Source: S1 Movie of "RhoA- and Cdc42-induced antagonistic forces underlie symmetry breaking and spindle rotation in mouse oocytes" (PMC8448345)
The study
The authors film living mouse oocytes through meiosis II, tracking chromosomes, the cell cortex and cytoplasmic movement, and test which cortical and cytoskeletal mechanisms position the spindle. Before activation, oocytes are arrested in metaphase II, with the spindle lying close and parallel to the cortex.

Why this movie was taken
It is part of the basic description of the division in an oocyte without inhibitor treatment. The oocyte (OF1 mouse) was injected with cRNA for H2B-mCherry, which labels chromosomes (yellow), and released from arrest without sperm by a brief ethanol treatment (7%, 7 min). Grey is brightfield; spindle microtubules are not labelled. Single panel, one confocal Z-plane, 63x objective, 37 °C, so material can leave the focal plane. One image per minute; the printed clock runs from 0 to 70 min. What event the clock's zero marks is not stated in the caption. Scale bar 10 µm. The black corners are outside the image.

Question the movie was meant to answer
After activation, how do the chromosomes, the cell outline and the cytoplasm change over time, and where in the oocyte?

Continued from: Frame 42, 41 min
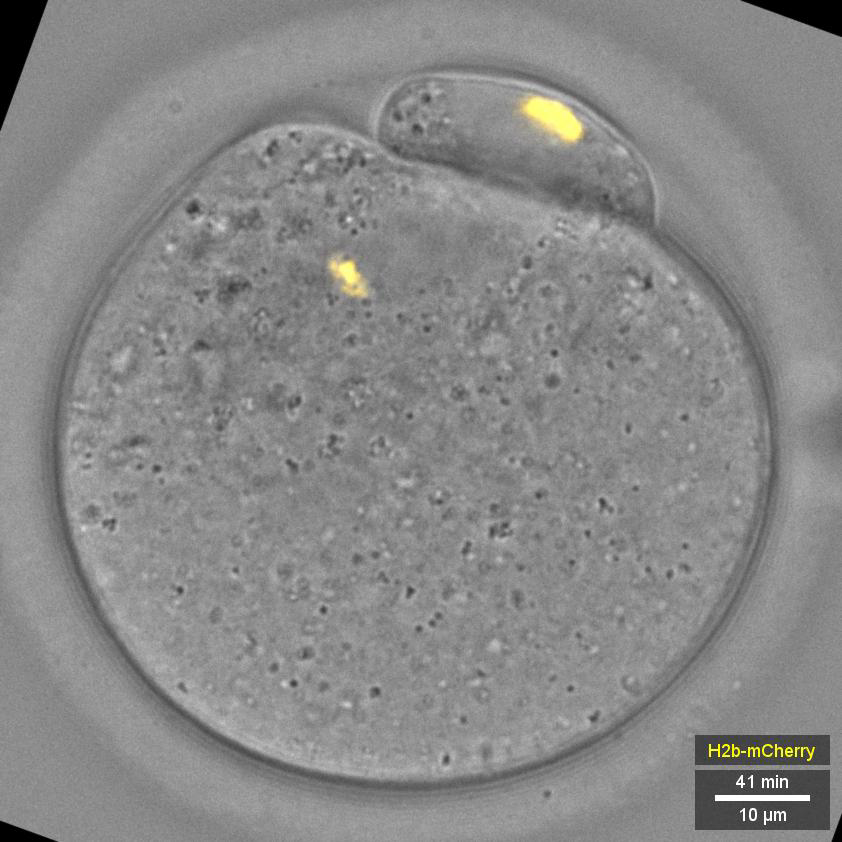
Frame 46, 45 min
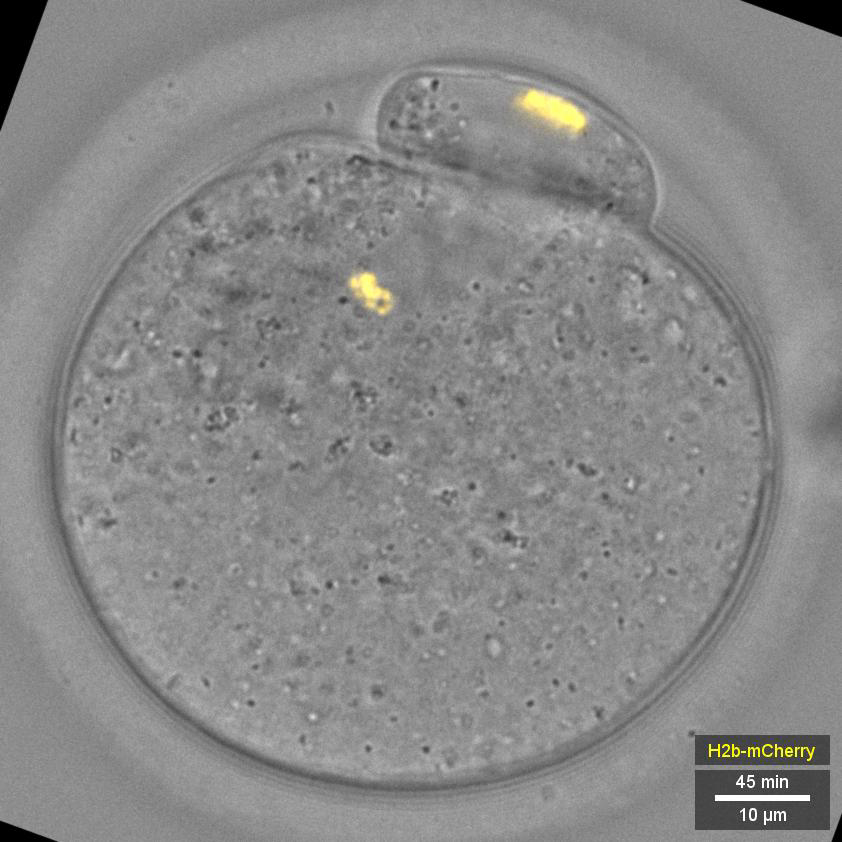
The oocyte turns its spindle about the polar-body end more quickly again, as the rival dome finishes emptying. The inner chromatid set travels about 2.7 µm, some 2.3 µm sideways under the polar body and 1.5 µm deeper, with most of this before 43 min. The axis tilts from about 38° to 45°, about 1.7° per minute against 1° before, while separation holds at 27 µm, so the two sets probably remain linked by a spindle of fixed length.

The stream from the collapsing dome continues around the set: cytoplasm on its dome side and over the spindle moves about 1.5–2 µm in the same direction, and granules ahead of it about 1–1.5 µm, whereas clusters 15–20 µm deeper barely move. The flow is thus local to the spindle region. It could push the set under the polar body, but the set moves somewhat further than its surroundings, so force transmitted through the spindle probably contributes and may itself drag cytoplasm.

The inner plate stays roughly perpendicular to the axis, whereas the polar-body plate rises almost 1 µm and settles further along the outer cortex, supporting local reorientation there. Small unlabelled gaps appear in the inner H2B-mCherry mass, possibly early telophase loosening, though one plane may simply cut between chromosomes.

The rival dome loses about another 1 µm as the egg rounds up. The polar-body base does not narrow further in this plane.

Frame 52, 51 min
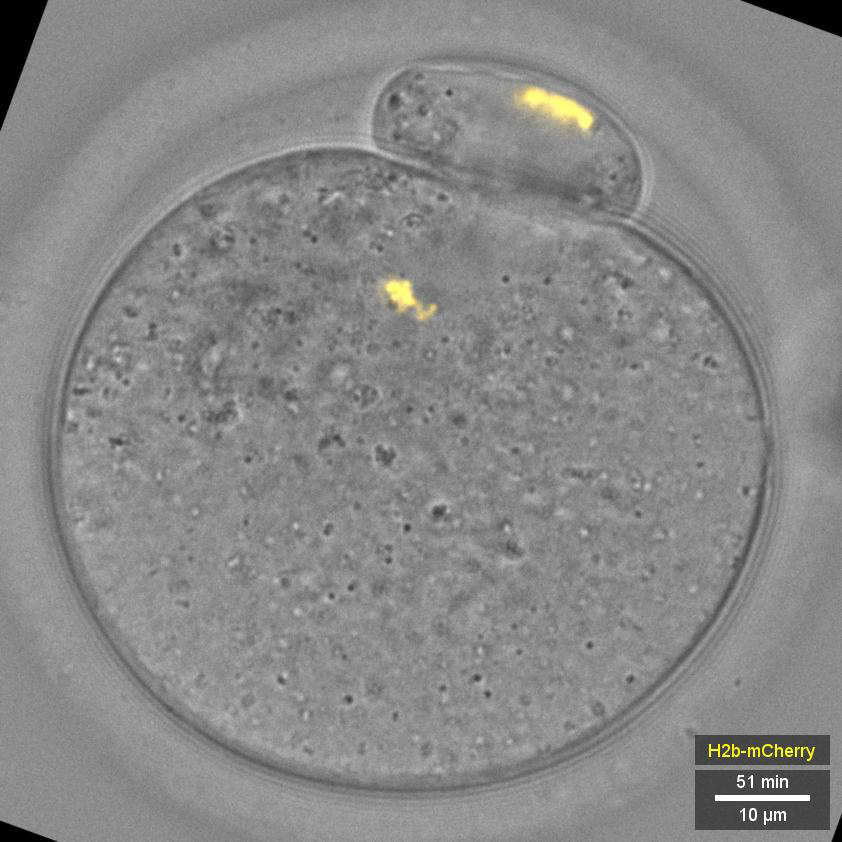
The egg finishes absorbing the rival protrusion, and the spindle makes its last turn and then slows. The inner chromatid set moves about 3.5 µm sideways under the polar body but only about 0.6 µm deeper, mostly before 48 min, tilting the axis from about 45° to 51°; turning falls from about 1.6° to 0.8° per minute after 48 min. Separation drops from 27 to about 25.5 µm; the spindle may be shortening, but the inner set dims around 49 min, so some tilt out of focus is equally possible.

Until 48 min, cytoplasm around the set still moves sideways with it, by about 1–1.5 µm on its dome side. This stream then fades together with the dome and with most of the set's motion, so both probably share a cause. Ahead of the set, cytoplasm keeps moving inward beneath the polar body, and by 51 min its source has shifted toward the polar body's outer shoulder, with granules there drifting inward and back toward the set.

The inner H2B-mCherry mass stays irregular, with a strand trailing from its deeper end, compatible with telophase loosening or with chromosomes crossing the focal plane. The polar-body plate spreads slightly along its outer cortex.

The rival dome is now a smooth part of the egg outline. The polar-body base narrows by about 2–3 µm, mainly at its outer shoulder, suggesting contraction or rounding up there, which could feed the new inward stream. No intact nuclear outline or completed abscission is visible.

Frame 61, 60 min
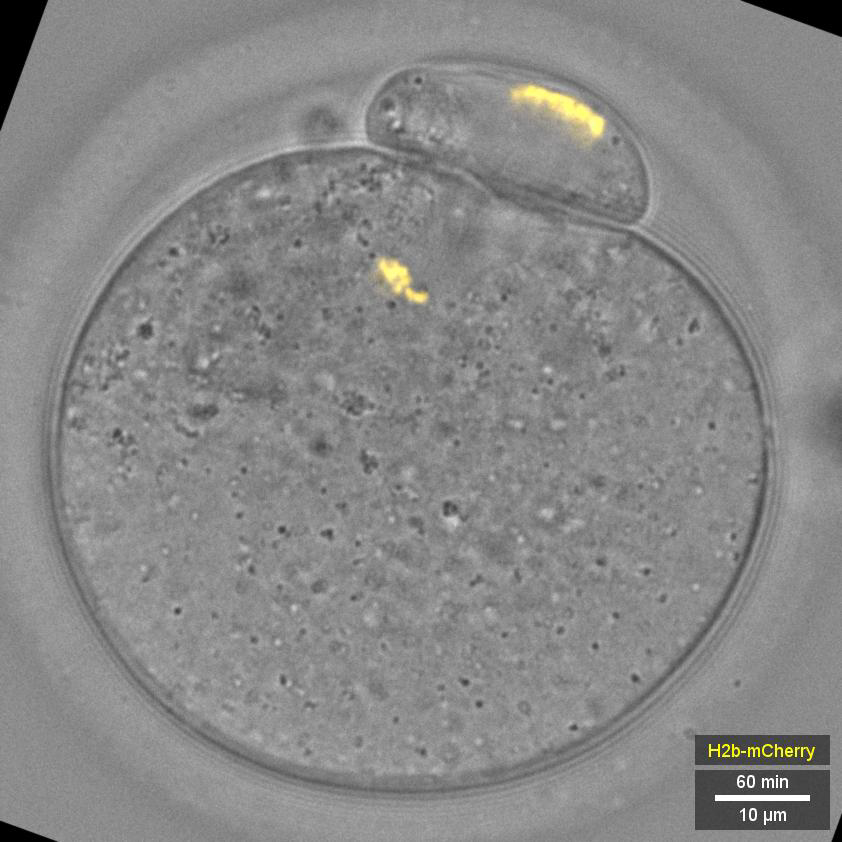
The egg has stopped turning its spindle and is sealing off the polar body. The inner chromatid set drifts nearly 2 µm back toward the cortex instead of sideways, mostly after 54 min, and the axis eases back from about 51° to 47°. Separation changes little, from about 25.5 to 25 µm, so the spindle hardly shortens; the set mainly swings back as the earlier driving motion ends, perhaps as the late spindle relaxes or bends, though tilt out of focus remains possible.

Cytoplasm now streams from beneath the polar body's outer shoulder inward and back toward the set, by about 1–2 µm, mainly before 56 min. This is the opposite sideways direction to the stream that accompanied the last rotation, and could come from the furrow closing on the outer side. Granules beneath the set do not rise with it, so flow does not simply carry it cortexward.

Between egg and polar body, the blurred band resolves into closely apposed boundaries across most of the base, with a kink about midway from about 55 min. This suggests the furrow has nearly closed, and the kink may mark the midbody, but one plane cannot establish abscission. The base regains most of its earlier width, so the narrowing at 51 min was not sustained and was probably focus or reshaping.

The polar-body plate lengthens by about 2 µm along the outer cortex, becoming beaded as chromosomes spread. Neither H2B-mCherry mass yet forms a nucleus.

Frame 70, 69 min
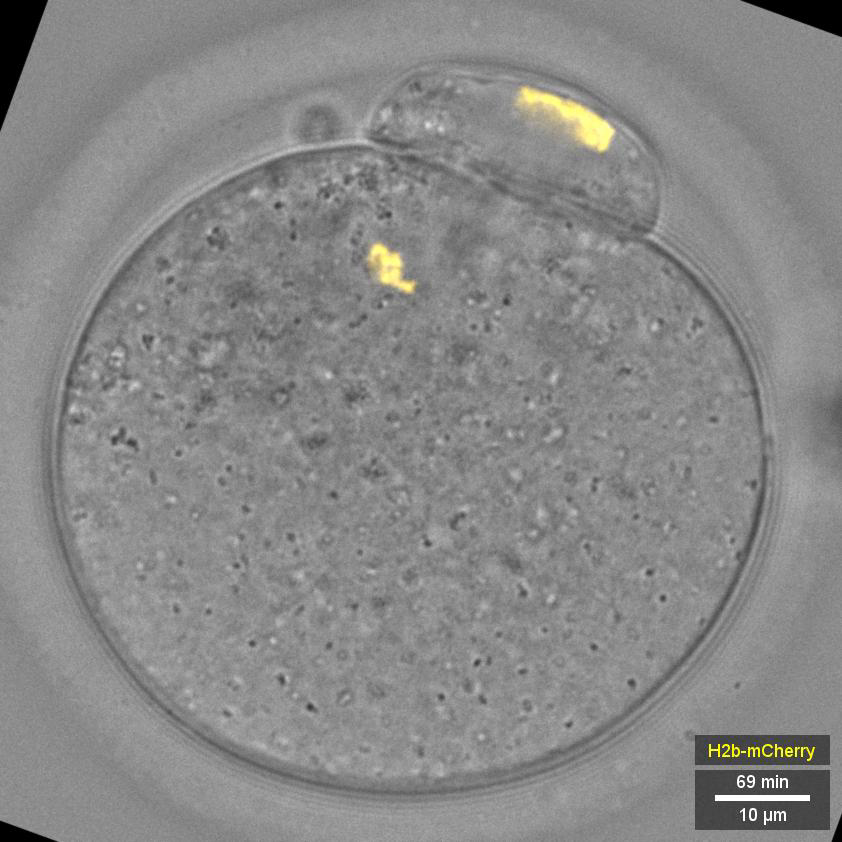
The egg has settled into late telophase: cytokinesis is nearly complete and the rotation remains finished, leaving most of the cytoplasm with the inner chromatid set. That set drifts gradually another 1.7 µm or so, about equally sideways and toward the cortex, while the polar-body plate shifts a little over 1 µm along with the polar body's leading end. The axis eases from about 47° to 39°, but separation holds near 25 µm, so the spindle remnant is not visibly shortening. Partial relaxation of a residual spindle, or polar-body reshaping, fits better.

The polar body extends about 1 µm along the egg surface, and its paired boundaries run more smoothly as the midway kink fades late. This supports sealing, though abscission is unproven and the kink's identity as a midbody remains uncertain.

The streaming that accompanied division has largely stopped: granules throughout the egg move by only a few tenths of a micrometre, apart from slight local drift. The inner H2B-mCherry signal dims and recovers, probably through focus. Neither mass has formed a nucleus; in mouse eggs pronuclei normally appear hours after activation.

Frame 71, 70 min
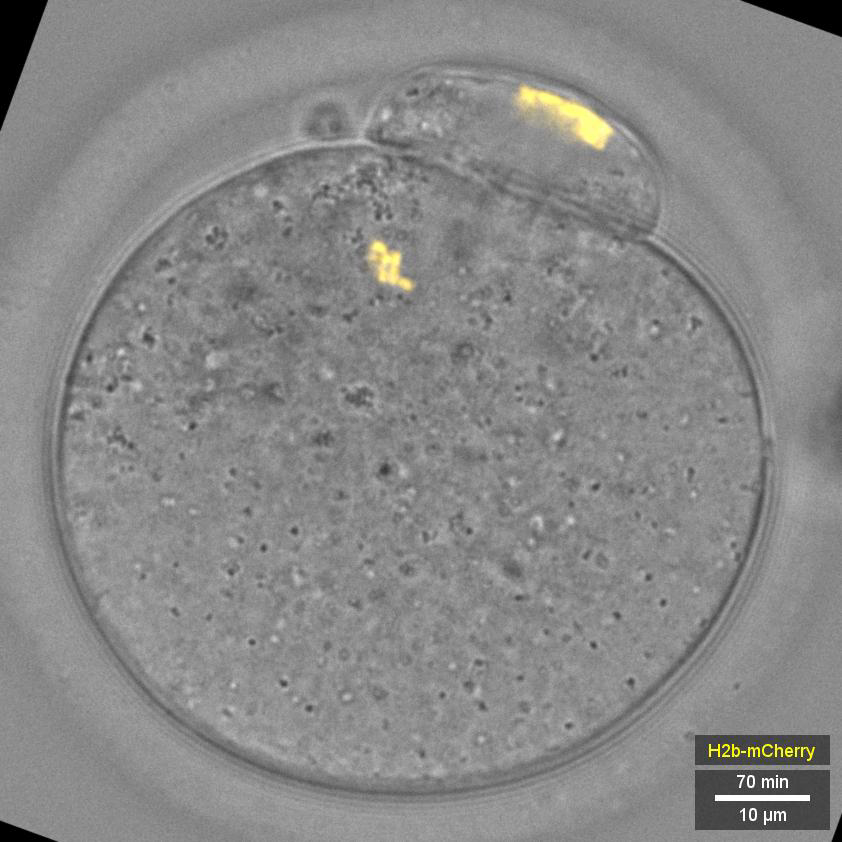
The egg does not visibly change over this last minute, so the division ends in a stable late-telophase arrangement. Both H2B-mCherry masses shift by less than 0.5 µm, their separation stays near 24.5 µm and their axis near 40°, and the polar body keeps its shape against the egg. Different granules come into view because the focus shifts slightly, so they are not evidence of renewed flow.

One chromatid set lies along the polar body's outer cortex, while the other sits roughly 12 µm inside the egg, which keeps nearly all the cytoplasm. The smoother, granule-poor region between the inner set and the polar body persists, so spindle remnants probably still exclude organelles there, though microtubules are unlabelled. Closely apposed boundaries still separate the two cells, consistent with a nearly or fully closed furrow, but abscission remains unproven. Both masses are still condensed and irregular, so the film ends before pronucleus formation.

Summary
The oocyte turns a spindle lying parallel to its cortex so that only one chromatid set enters the polar body. From 0 to 16 min, anaphase separates the sets from about 5 to 20 µm. From about 11 min a one-sided furrow, probably RhoA-driven actomyosin, cuts inward between them, leaving a dome over each set. From other work, chromatin Ran-GTP promotes such protrusions through Cdc42 and cortical actin (PMC3690527). Cytoplasm beneath the spindle reverses from a slight cortexward creep to inward streaming as the furrow forms. Symmetry breaks slightly at 13–16 min and clearly by 21 min: the right set rises with its dome while the left sinks. The axis tilts from 14° at 21 min to 51° at 51 min, and the right set is enclosed by about 36 min. Elongation stops near 27.5 µm by about 35 min. The egg flattens the rival dome mainly between 36 and 45 min, sending its cytoplasm past the inner set, and absorbs it by 51 min. By 60–70 min the polar body is nearly sealed, streaming has faded and the axis eases to about 40°. Chromosomes remain condensed; abscission is unproven.

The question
The movie answers clearly for chromosomes and cell outline, and largely for cytoplasm in this plane. Chromatids separate parallel to the nearby cortex, then rotate: one set enters the right dome and the other moves deeper (0, 16, 31 and 51 min). The cortex changes mainly near the spindle: two domes flank a furrow at 16 min, one holds its chromatids at 31 min, and one polar body remains by 51 min. Cytoplasm creeps cortexward at 0–5 min, then streams inward beneath the spindle from about 11–13 min, fastest at 13–21 min, with a return along the flank of the sinking set that lasts weakly to about 36 min. From 36 to 48 min it flows from the collapsing dome under the polar body, and around 48–56 min inward from the polar body's outer shoulder; distal cytoplasm barely moves. Focus shifts limit exact speeds. One oocyte in one plane cannot show what drives rotation or why the right set wins.

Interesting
First, the left dome persists at 31 min, although its chromatids lie roughly 16 µm below its crest, then collapses. The cap may outlive its chromatin signal, or furrow tension may hold the dome up. In another oocyte of the study carrying an F-actin reporter, actin stays bright over the rival dome as its chromatids retreat and fades just as that dome flattens, which favours a lingering cap. The delay is clear here, its cause only probable. Imaging myosin and a Ran-GTP sensor together would help.

Second, the inner set speeds up as the rival dome collapses, swinging beneath the polar body at 36–48 min without elongation while nearby cytoplasm streams the same way. Returning cytoplasm may push the set about a pivot at the polar-body end, or the turning spindle may drag the cytoplasm. The shared timing and direction are clear, the causal order is not; the set usually moves further than its surroundings, so spindle-borne force probably contributes. Cutting the midzone by laser during 3D flow tracking would test this.

Third, the polar-body chromatids turn and spread along its outer cortex, lengthening by about 2 µm between 51 and 60 min, while the inner set stays compact. Cortical attachment or flattening by the polar body's shape could explain this. The spreading is clear, attachment a guess. Local actin disruption after enclosure, imaged in 3D, would distinguish them.

